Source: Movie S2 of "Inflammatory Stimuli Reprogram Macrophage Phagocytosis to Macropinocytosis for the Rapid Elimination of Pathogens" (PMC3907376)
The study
The authors treat cultured mouse macrophages with inflammatory stimuli (interferon-γ, TNFα, or the phorbol ester PMA) and ask how this affects the uptake of bacteria and other cargo, and what part the macrophage protein coronin 1 plays.

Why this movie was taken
It follows coronin 1 in live macrophages activated with interferon-γ (IFN-γ); companion movies show non-activated and PMA-treated cells. The cells express wild-type coronin 1 fused to EGFP (green: where coronin 1 is). The grey image appears to be transmitted light, showing whole cells. Single panel. The printed clock, read as h:min:s, runs from 00:00:30 to 06:34:30, about 1 min between distinct frames (many frames are duplicated). No scale bar. Not stated for this movie: the exact macrophage line or genetic background, the IFN-γ dose, and when IFN-γ was added relative to the first frame. No bacteria or beads are mentioned.

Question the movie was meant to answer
Where is coronin 1 in macrophages exposed to IFN-γ, and does its distribution change over several hours, and if so how and when?

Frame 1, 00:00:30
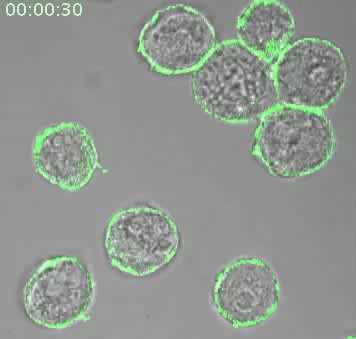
These macrophages hold coronin 1 mainly at the cell edge, so at the start of the recording the cells have a cortical distribution. Coronin 1 is a leukocyte WD-repeat protein; other work shows that it is a cortical protein that forms trimers through a coiled coil [PMC7606305] and associates with both F-actin and the plasma membrane. The cortex beneath that membrane is where a macrophage builds ruffles and phagocytic cups, so moving coronin 1 on or off it could alter how cargo is taken up. IFN-γ signals through JAK–STAT1 and changes gene expression over hours, a timescale this recording can follow; the experiment asks whether coronin 1 stays at the cortex meanwhile.

Coronin 1-EGFP now rims every rounded cell, while in most cells the granular, vesicle-rich interior carries little signal; a weak cytosolic pool could fall below the display threshold. The smaller isolated cell is a partial exception, with a speckled band inside one side of its rim that may be sloping cortex or a little cytoplasmic protein. The rim is uneven, with thicker patches and a few small coronin 1-positive projections, probably local ruffles or retraction remnants. Signal is strong where the clustered cells touch, perhaps simply because two cortices lie side by side. One cell in the cluster has a denser patch near its neighbours, possibly folded membrane seen face-on. Since the time of IFN-γ addition is unknown, this is a starting point, not necessarily an unstimulated state.

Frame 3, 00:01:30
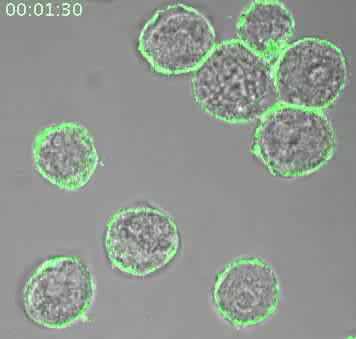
The macrophages keep coronin 1 at the cortex over this minute: every cell still has its rim, the thicker arcs stay in the same places, and the interiors remain largely free of signal. Individual coronin molecules may still exchange with the cytosol, but a steady-state image like this cannot show that turnover.

The dense patch in the clustered cell and the strong signal at the contacts also persist, so they outlast a one-minute fluctuation. The fine projection on the isolated, smaller macrophage looks shorter and fainter, perhaps retracting or moving out of the focal plane; one interval cannot tell these apart. That cell and the central one show slightly more speckle just inside the rim, too little to call redistribution. One minute is also short for a response that depends on IFN-γ-induced gene expression.

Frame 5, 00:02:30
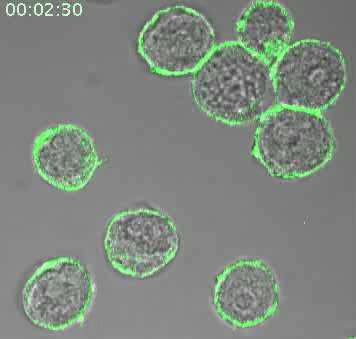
The macrophages still hold coronin 1 at the cortex, with only small local remodelling. The fine process on the smaller isolated cell is visible again, pointing outward from a slightly drawn-out corner of the rim, so the earlier suggestion that it was retracting is not supported; it probably flexes or moves through the focal plane. The projection on the isolated cell farthest from the cluster is instead shorter, now a compact knob on the rim, which could be retraction or the same kind of movement. The knob on the lowest clustered cell persists.

The contacts now qualify an earlier explanation. Between the two large neighbours, coronin 1 forms a wedge that tapers until part of the shared border is almost unlabelled, as it was a minute ago. Two apposed cortices alone would not predict that gap, so coronin 1 may be locally sparse there, or the border may be tilted. The central isolated cell shows a faint speckled band inside its rim, possibly folded surface membrane; one frame cannot establish internalization.

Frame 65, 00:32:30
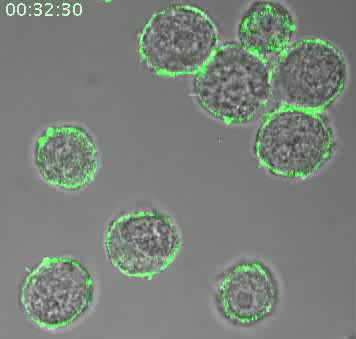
The macrophages still hold most coronin 1 at the cortex after half an hour, but the rim has become thinner and more beaded in some of them. The change is gradual and unequal: the lone cell and the rightmost clustered cell lose about a third of their rim signal, the middle isolated cell and the one farthest from the cluster lose none, and most others lose about a tenth. It could reflect local actin turnover and partial loss of coronin 1 from the membrane, and bleaching may contribute, but brighter halos and altered internal detail point to a focal shift reaching cells of different height. The lone cell whose ring now lies inside its dark outline fits a different optical section, so its smaller ring is not evidence of internalization.

Local changes are more convincing. The smaller isolated cell lost its fine process within about five minutes and has not regrown it, so retraction is now likelier than the flexing I favoured. The lowest clustered cell slowly flattened its knob, while its large neighbour built a lasting new one on its free edge. The uppermost clustered cell's dense patch broke into scattered speckles. The wedge between the large neighbours thinned, yet the contact above the lowest cell stayed strong, so coronin 1 loss is not uniform.

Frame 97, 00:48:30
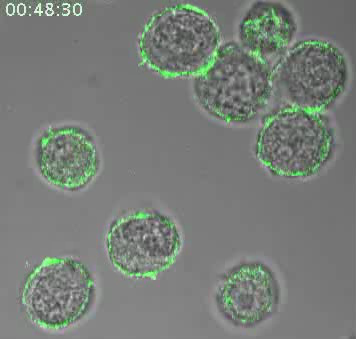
The macrophages still keep most of their coronin 1 at the cortex, but they now differ more in how much remains there. The central clustered cell gradually loses label along its free edge and its knob shrinks, so that knob was less lasting than I suggested. Its upper neighbour keeps a strong rim, and their shared contact stays bright, so much of that contact signal probably comes from the neighbour. Uniform bleaching alone would not explain this contrast; local actin disassembly, coronin 1 release or differences in cell height could. The contact above the lowest cell, strong until now, has narrowed toward one end.

The uppermost clustered cell and the lone cell gradually shift from rim to a central mesh or speckles inside an unlabelled margin. This could be internal coronin 1, but a section grazing the cortex near a cell's top or bottom would look the same. Meanwhile, the middle isolated cell strengthens a projection on its lower edge, so cortical assembly continues locally.

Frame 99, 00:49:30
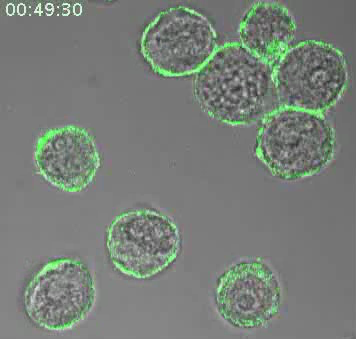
Most macrophages have probably kept a coronin 1-rich cortex all along: within one minute the rims become more complete in nearly all cells, touching or isolated, and the uppermost clustered cell's central mesh gives way to a peripheral ring. Cortical actin can reassemble this fast, but such synchrony across separate cells, with the halos fading and internal texture sharpening at the same moment, points to refocusing rather than a wave of recruitment. The loss, thinning and cell-to-cell differences I attributed partly to actin disassembly or coronin 1 release were therefore mostly focal drift, and bleaching was minor.

The lone cell is the exception. It does not return to the sharp, thin rim it began with: coronin 1 now forms a broad speckled band, and the zone beneath the rim is about two-thirds as bright as the rim, against a fifth at the start. This could be a first cytoplasmic pool or a section nearer that cell's top, since a faint halo remains.

The uppermost cell again has a dense patch beside its neighbours, the large neighbours share a tapering wedge, and the lowest cell shows a knob on its free edge, so these probably persisted out of plane. In the other cells, nothing at 49 minutes shows IFN-γ displacing coronin 1 from the cortex.

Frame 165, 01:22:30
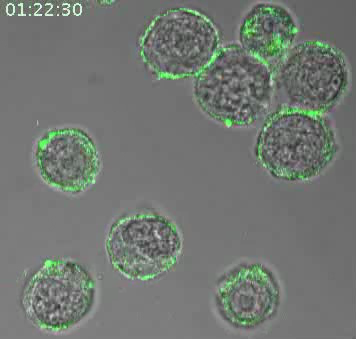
Most macrophages probably still keep coronin 1 on the cortex, and most of the apparent remodelling over these 33 minutes repeats the earlier focal drift. As bright halos return, rims thin and bead, and the uppermost cell's rim gradually gives way to interior patches, as it did before the refocusing at 49 minutes.

The lone cell is the strongest hint of redistribution. It keeps a broad coronin 1 band around its clear centre, thicker on one side, until about 1:14, with the zone beneath the rim still about 0.6 times as bright as the rim; only then do drift and halos draw the ring inside its outline. An early cytoplasmic pool in this one cell is therefore possible, though a tilted section is not excluded.

The knobs follow the drift: the lowest clustered cell's flattens while the central clustered cell's emerges from a thickened arc. I earlier read this exchange as local flattening and building; its recurrence suggests instead stable coronin 1-rich protrusions at different heights, passing through the focal plane in turn. The smaller isolated cell's broad cortical patch contracts to a compact knob, which may be real actin-rich membrane gathering but could be the same effect. The contact above the lowest cell stays strong. So at 82 minutes the other cells give no demonstrable release of coronin 1 into the cytosol.

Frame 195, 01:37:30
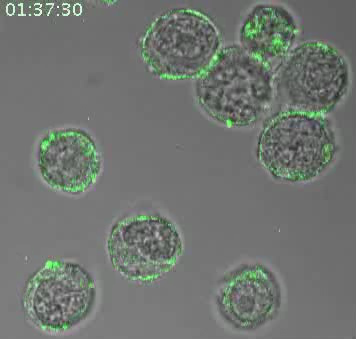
The macrophages still keep coronin 1 mainly at the cortex, with no visible cytosolic rise at 97 minutes. Most rims thin slightly and grow more beaded, while the lone cell's ring and the uppermost cell's interior patches persist, so the drifting optical section remains the simplest explanation.

Two local changes are harder to explain by focus alone. The smaller isolated cell's compact knob breaks into separate patches along the same stretch of cortex, while the central clustered cell's knob hardly changes. This makes real actin-membrane rearrangement in the isolated cell more likely, though the two knobs may sit at different heights.

The lowest clustered cell repeatedly shows a patch just inside its free edge, which now resolves into a small loop. A ruffle or cup seen partly face-on could look like this, and a coronin 1-coated macropinosome is possible, but nothing is seen moving inward. The contact above this cell has thinned, so it is less constant than I described.

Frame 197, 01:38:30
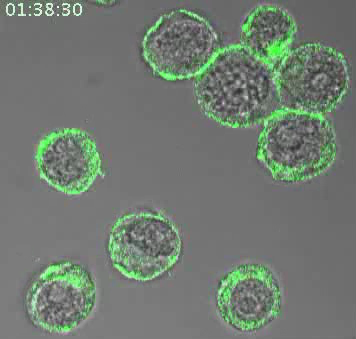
The macrophages show a coronin 1-rich cortex again at 98 minutes, but this time the cytoplasm beneath it is labelled as well. Nearly every rim fills in within a minute, the uppermost clustered cell's interior patches give way to a ring with its dense patch, and the wedge between the large neighbours returns. As at 49 minutes, such synchrony in separate cells fits refocusing, not recruitment.

What the refocusing reveals differs from 49 minutes. In the isolated cells the zone beneath the rim was then about 0.25–0.65 times as bright as the rim; now it is 0.4–0.9 times, and in the lowest clustered cell it rises from about 0.3 to 0.9. The signal stops at a clear centre, probably the nucleus, as a cytoplasmic or vesicle-associated pool would. Coronin 1 therefore probably built up inside during the intervening drift, which hid it, so its onset cannot be timed. Rims are no dimmer than at 49 minutes, so transfer from the cortex is not the only possibility: new protein could add to the pool, and a raised detector gain could lift a weak one above the display threshold.

The smaller isolated cell's patches are again one broad arc, and a fine process projects from its edge. I was probably wrong to favour real rearrangement there. The lowest clustered cell's loop merges into the band, weakening the macropinosome idea.

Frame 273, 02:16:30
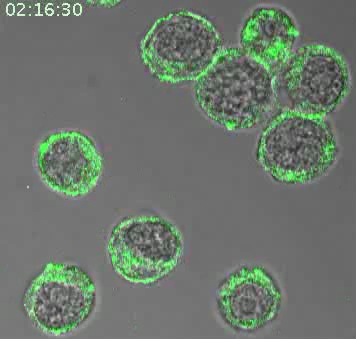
The macrophages now probably hold some coronin 1 in the cytoplasm as well as at the cortex. The inner band seen at 98 minutes persists through sharp and softer focus. It becomes clearer beside the off-centre nucleus in the middle isolated cell, in the cluster's rightmost cell and as a crescent in the large cell at the cluster's far end, whose inner signal nearly doubles between about 1:39 and 2:16 while its rim does not brighten. That rise is gradual, with no refocusing step. The label fills the space between rim and probable nucleus, as a released pool excluded from the nucleus would.

Rims thin late in the interval, but halos also return and the central clustered cell's knob reappears, so focal drift still contributes. Similar drift earlier left the middle isolated cell's interior much emptier, so I now favour slow, partial redistribution over sloping cortex alone. The central clustered cell gains only a narrow band, so the response is uneven.

In other work on cytokine-activated macrophages, protein kinase C phosphorylates serines in coronin 1's coiled coil, the trimer comes apart, and 14-3-3ζ carries the protein from cortex to cytoplasm [PMC7606305]. That would fit, but this movie reports neither phosphorylation nor trimer state. A smooth unlabelled space widens between the rightmost cell's band and its large neighbour, either a gap or a vacuole.

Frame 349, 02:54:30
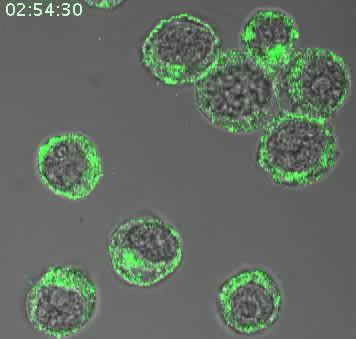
The macrophages now hold more of their visible coronin 1 in the cytoplasm, while a cortical pool remains. Cells apparently refocus together between about 2:28 and 2:35, as halos shrink and the central clustered cell's knob disappears, but the inner label survives this and persists for the next 20 minutes. After the earlier refocusings most rims sharpened; this time several stay broad and speckled, which strengthens the case for partial redistribution.

The middle isolated cell concentrates coronin 1 in a patch against the indented side of its probable nucleus. Macrophages often keep the centrosome, Golgi and many vesicles there, so the protein may gather around membranes or actin rather than simply diffuse; no compartment marker tests this. The central clustered cell also gains a wide peripheral band and a less distinct free edge, so my description of it as largely clear inside no longer holds. The large cell at the cluster's far end keeps a crisp outer rim alongside its internal crescent, so release remains incomplete and uneven.

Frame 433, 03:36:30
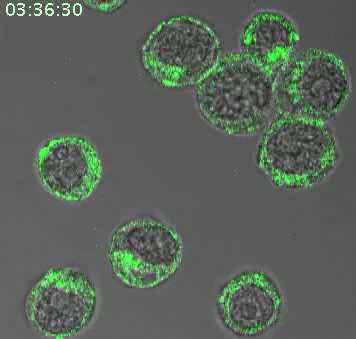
The macrophages hold a stable mixed distribution over these 42 minutes: coronin 1 stays in the cytoplasm around the probable nuclei while a cortical pool remains. The isolated cells keep broad inner bands through small focus changes, so this looks like a sustained state rather than a passing fluctuation, though neither pool can be quantified here.

The middle isolated cell retains its patch in the nuclear indentation, which favours binding to something there, perhaps membranes or actin, over free diffusion alone. The rightmost clustered cell gathers part of its inner band into a compact patch beside the nucleus by about 3:08, then loosens it again by 3:36. The smooth space beside that band now appears enclosed by the cell's own speckled edge, making a vacuole or organelle-poor cytoplasm likelier than a gap between cells.

The central clustered cell again shows a distinct free edge, so its earlier blurring was probably focal rather than loss of cortical coronin 1.

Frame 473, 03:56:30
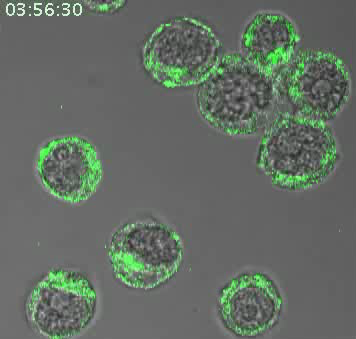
The macrophages keep the same mixed distribution for another 20 minutes: coronin 1 fills broad bands of cytoplasm around the probable nuclei, and part of it stays cortical. A round, nucleolus-like body inside the clear area of the rightmost clustered cell strengthens the view that these areas are nuclei, and therefore that the bands are cytoplasm. The protein is too patchy to be simply dissolved there. The middle isolated cell still holds its patch in the nuclear indentation, suggesting sustained association with local membranes or actin.

The rightmost clustered cell's perinuclear band tightens and spreads repeatedly, so its earlier compaction was probably fluctuation rather than a directed step. Beside it, the smooth space clears around 3:50, then looks partly speckled at 3:56. That favours changing cytoplasm over a fixed vacuole, although the late shift in internal texture suggests refocusing. Nothing shows coronin 1 returning wholesale to the cortex or leaving it completely.

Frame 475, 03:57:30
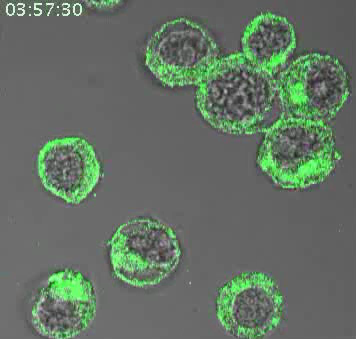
The macrophages almost certainly did not move coronin 1 in this minute. Every cell's label brightens at once as halos fade, which fits a refocus, but the sharper section shows how much protein is now inside. After the refocusing at 49 minutes, most interiors stayed largely clear inside the rims. Now coronin 1 fills the cytoplasm around the probable nuclei, and in the lowest clustered cell the inner band is brighter than the rim. The smaller and middle isolated cells look much as they did after the refocusing near 2:34, so most of their redistribution was already complete; the central and lowest clustered cells have gained more inner label since. Thin rims show that a cortical pool remains.

The cytoplasmic pool is concentrated on one side in several cells. The rightmost clustered cell has a rounded patch against its nucleus, the lowest clustered cell a dense band beside its own, and the isolated cell farthest from the cluster a large cap, whereas the lone cell has a nearly even ring. Off-centre nuclei leave more cytoplasm on one side, but the compact patches suggest local association, perhaps near the centrosome or Golgi.

The rightmost cell's edge now appears to exclude the smooth space, so placing it inside that cell was probably wrong.

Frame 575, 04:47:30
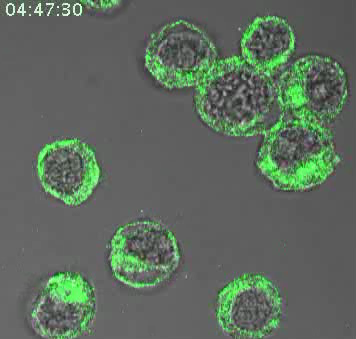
The macrophages hold the mixed distribution for another 50 minutes, with coronin 1 in the cytoplasm around the probable nuclei and a remaining cortical rim. No wave of release or return is visible, so redistribution seems to have approached a plateau.

The rightmost clustered cell keeps its compact patch in the same place beside the nucleus, supporting sustained local association. The middle isolated cell's patch instead loosens, compacts and then spreads into a strand along the nucleus, so its binding may be more dynamic than I implied, although focus could contribute. Small unlabelled spots within the capped isolated cell's dense region may be vesicles excluding coronin 1.

The smaller isolated cell transiently extends a labelled point, now gone, so its cortex probably still remodels. The smooth space persists inside a thin line continuing the central clustered cell's outline; a vacuole or organelle-poor cytoplasm there is now plausible.

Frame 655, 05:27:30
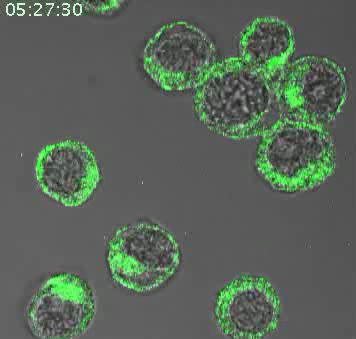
The macrophages sustain the mixed distribution for another 40 minutes: coronin 1 stays in the cytoplasm around the nuclei, and thin cortical rims remain. This extends the plateau, with neither complete release nor a return to the starting pattern.

Within it, the protein still shifts locally. In the middle isolated cell, the strand along the nucleus gathers back into a compact patch in the nuclear indentation by about 5:07 and stays there. Its return to the same place supports a fixed site, perhaps the centrosome or Golgi region, that coronin 1 repeatedly concentrates around. The rightmost clustered cell's patch changes outline but not position.

The lowest clustered cell gradually withdraws a labelled point from its free edge and rounds up, while its dense inner band becomes more even, so its cortex probably still remodels. The uppermost clustered cell's label grows lopsided, denser beside its neighbours and thinner elsewhere; local cortical enrichment or a tilt in the section could explain this. The spots within the capped cell's dense region are gone, consistent with mobile vesicles or a focal change.

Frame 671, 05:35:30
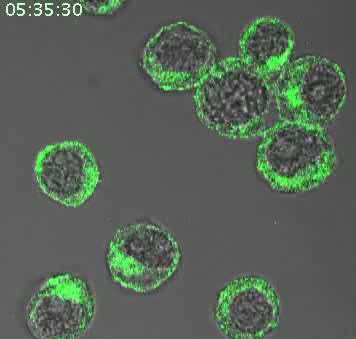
The macrophages keep the same mixed distribution over these eight minutes: coronin 1 remains in the cytoplasm around the nuclei and along thin cortical rims. No wave of release or return appears, so the plateau holds.

The rightmost clustered cell retains its compact patch beside the nucleus, changing only in outline. The middle isolated cell's patch stays in the nuclear indentation but ends slightly looser and more mottled. The site thus persists while its density varies, as if coronin 1 exchanges around a stable centrosome- or Golgi-associated structure, though no marker identifies one. The uppermost clustered cell stays lopsided, its dense crescent facing its neighbours, which supports lasting cortical enrichment there, although a tilted section could still contribute.

The smooth space now lies against a clearer, curved edge of the rightmost cell and matches the cell-free background in texture. A gap enclosed by neighbouring cells therefore becomes more plausible again than the vacuole I suggested, but is not settled.

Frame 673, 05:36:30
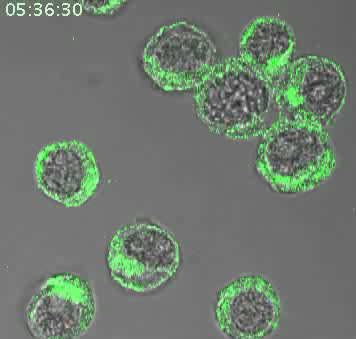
The macrophages almost certainly did not redistribute coronin 1 in this minute. The cell-free background and the transmitted-light image of every cell brighten together by about a quarter, while the total coronin 1 signal changes by only about 5%, so this is a change in transmitted illumination rather than protein movement. The cytoplasmic bands around the nuclei and the thin cortical rims stay in place through it, as they should if the label is independent of that light.

The rightmost clustered cell's patch remains compact against its nucleus, and the middle isolated cell's patch stays in the nuclear indentation, only slightly more diffuse. Both fit lasting association with a local structure. The uppermost clustered cell still concentrates coronin 1 toward its neighbours, although the edge of that crescent is softer and blends into the contact. The central clustered cell's label encloses a small, weakly labelled pocket near its free edge; this could be a fold or a vacuole, but a single minute cannot show that it is newly formed. The smooth space still matches the background, which modestly favours a gap between cells.

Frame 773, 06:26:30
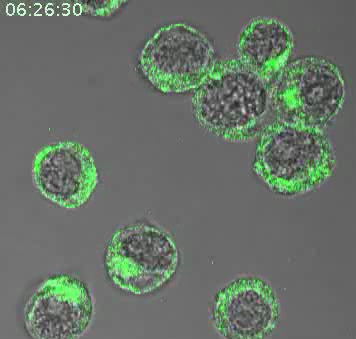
The macrophages hold the mixed distribution for another 50 minutes: coronin 1 stays around the nuclei while thin cortical rims remain. The plateau has now lasted about three hours, which fits a new steady state better than a transient response. The non-activated companion makes a link to IFN-γ more plausible: its macrophages keep coronin 1 in rims with no growing inner band for more than five hours under similar repeated drift and refocusing. One movie of each cannot prove the link.

The local concentrations are just as durable. The rightmost clustered cell keeps its patch against the same side of its nucleus, whereas the middle isolated cell's patch loosens around 5:52 and then gathers again in the nuclear indentation. This is what exchange around a fixed perinuclear structure would produce. The uppermost clustered cell keeps its dense crescent toward its neighbours, making lasting polarity likelier. The lowest cell's dense band looks thinner at the end, but a slight focal change could explain that.

The central clustered cell's small pocket is no longer distinct, so it was probably not a stable vacuole. The smooth space nearby narrows and blurs at times, so its identity stays unresolved.

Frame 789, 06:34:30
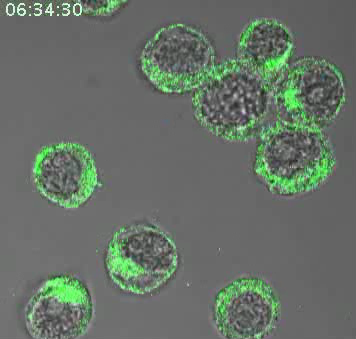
The macrophages end the recording in the same mixed state: coronin 1 occupies the cytoplasm around the nuclei, with thinner cortical rims. Compared with the first hour, when all but the lone cell had mostly clear interiors in focus, this supports partial redistribution over hours. It was possible in the lone cell by about 50 minutes, plain in several cells at the refocusing near 98 minutes, still growing in some at 2–4 hours, and settled by about 4. Focal drift blurs the onset, and the movie alone cannot assign the cause to IFN-γ.

Within that steady state the protein still rearranges locally. The rightmost clustered cell's patch grows more ragged but stays against its nucleus, and the middle isolated cell's patch loosens in place, again fitting exchange around a perinuclear structure. A small bright spot in the central clustered cell, beside its contact with the cell at the cluster's far end, disperses by 6:30. The smaller isolated cell's edge shows a tiny labelled point, clearest at the end, so the cortex can probably still build protrusions. The lowest cell's dense band is broad, so its apparent thinning was not a lasting loss.

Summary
Coronin 1 associates with F-actin and the plasma membrane, so its place at the cortex positions it to influence ruffling and uptake. At 00:00:30 these macrophages hold most visible coronin 1 in a cortical rim, and at 00:49:30 most still do, although the lone cell already has a broad, speckled band. Most rim thinning and beading in the first 80 minutes recurred with focal drift. When the cells come back into focus at 01:38:30, the zone beneath the rim is 0.4–0.9 times as bright as the rim in the isolated cells, against 0.25–0.65 times after the refocusing at 49 minutes. Inner label then grows further without a refocusing step in some cells, such as the large cell at the cluster's far end, and is plain by 02:54:30. From about 4 hours to 06:34:30 the distribution stays mixed: cytoplasmic bands around clear nuclei, juxtanuclear concentrations in some cells, and thinner cortical rims. In the last two hours rim and inner signal mostly dim together, as bleaching would cause, without further transfer. In other work, cytokine-activated macrophages phosphorylate coronin 1 through protein kinase C, its trimer comes apart, and 14-3-3ζ carries it from cortex to cytoplasm [PMC7606305]. That could produce this, but newly made protein filling the cytoplasm could too, since rims did not dim when inner label first appeared. The cells stay rounded and nearly stationary throughout, so gross spreading does not explain the shift.

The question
Coronin 1 starts mainly cortical and becomes partly cytoplasmic over several hours, without leaving the cortex completely. The movie answers where it is, and that it changes, fairly clearly: compare 00:00:30 and 00:49:30 with 01:40:30, 02:54:30, 04:47:30 and 06:34:30. It answers when only partly: the main rise became visible between 49 and 98 minutes, but focal drift hid its course, and a change of detector gain at the refocusings cannot be excluded. Gain alone would not explain the later growth in single cells without a refocusing step. The non-activated companion supports a link to IFN-γ: over more than five hours, with similar drift and refocusing, none of the six cells measured gains inner label relative to its rim. PMA-treated cells start with patchier rims and also show patchy label inside by 3 hours, so the shift may not be specific to IFN-γ. The time of IFN-γ addition and the imaging settings are not given, so the cause remains probable, not shown.

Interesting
First, several cells concentrate coronin 1 beside the nucleus, notably the rightmost clustered and middle isolated cells. It may gather around the centrosome, Golgi or endosomes. The concentration is fairly certain, its identity a guess; organelle markers, F-actin labelling and photobleaching recovery would test it.

Second, cells differ in timing and degree. The lone cell has a broad band by 00:49:30, the lowest clustered cell's inner band outshines its rim by about 02:35, and the large cell at the cluster's far end keeps a crisp rim at 02:54:30. This may reflect unequal IFN-γ signalling or coronin 1 expression, or different optical heights. I am moderately sure; z-stacks with a STAT1 reporter in single cells would help.

Third, the uppermost clustered cell often holds dense coronin 1 toward its neighbours, from 00:00:30 to 06:34:30, though at 04:47:30 its ring is more even. Contact may polarize its cortex. Confidence is low, since tilt or overlapping cells could mimic this; three-dimensional imaging with a membrane marker, in contacting and isolated cells, would tell.

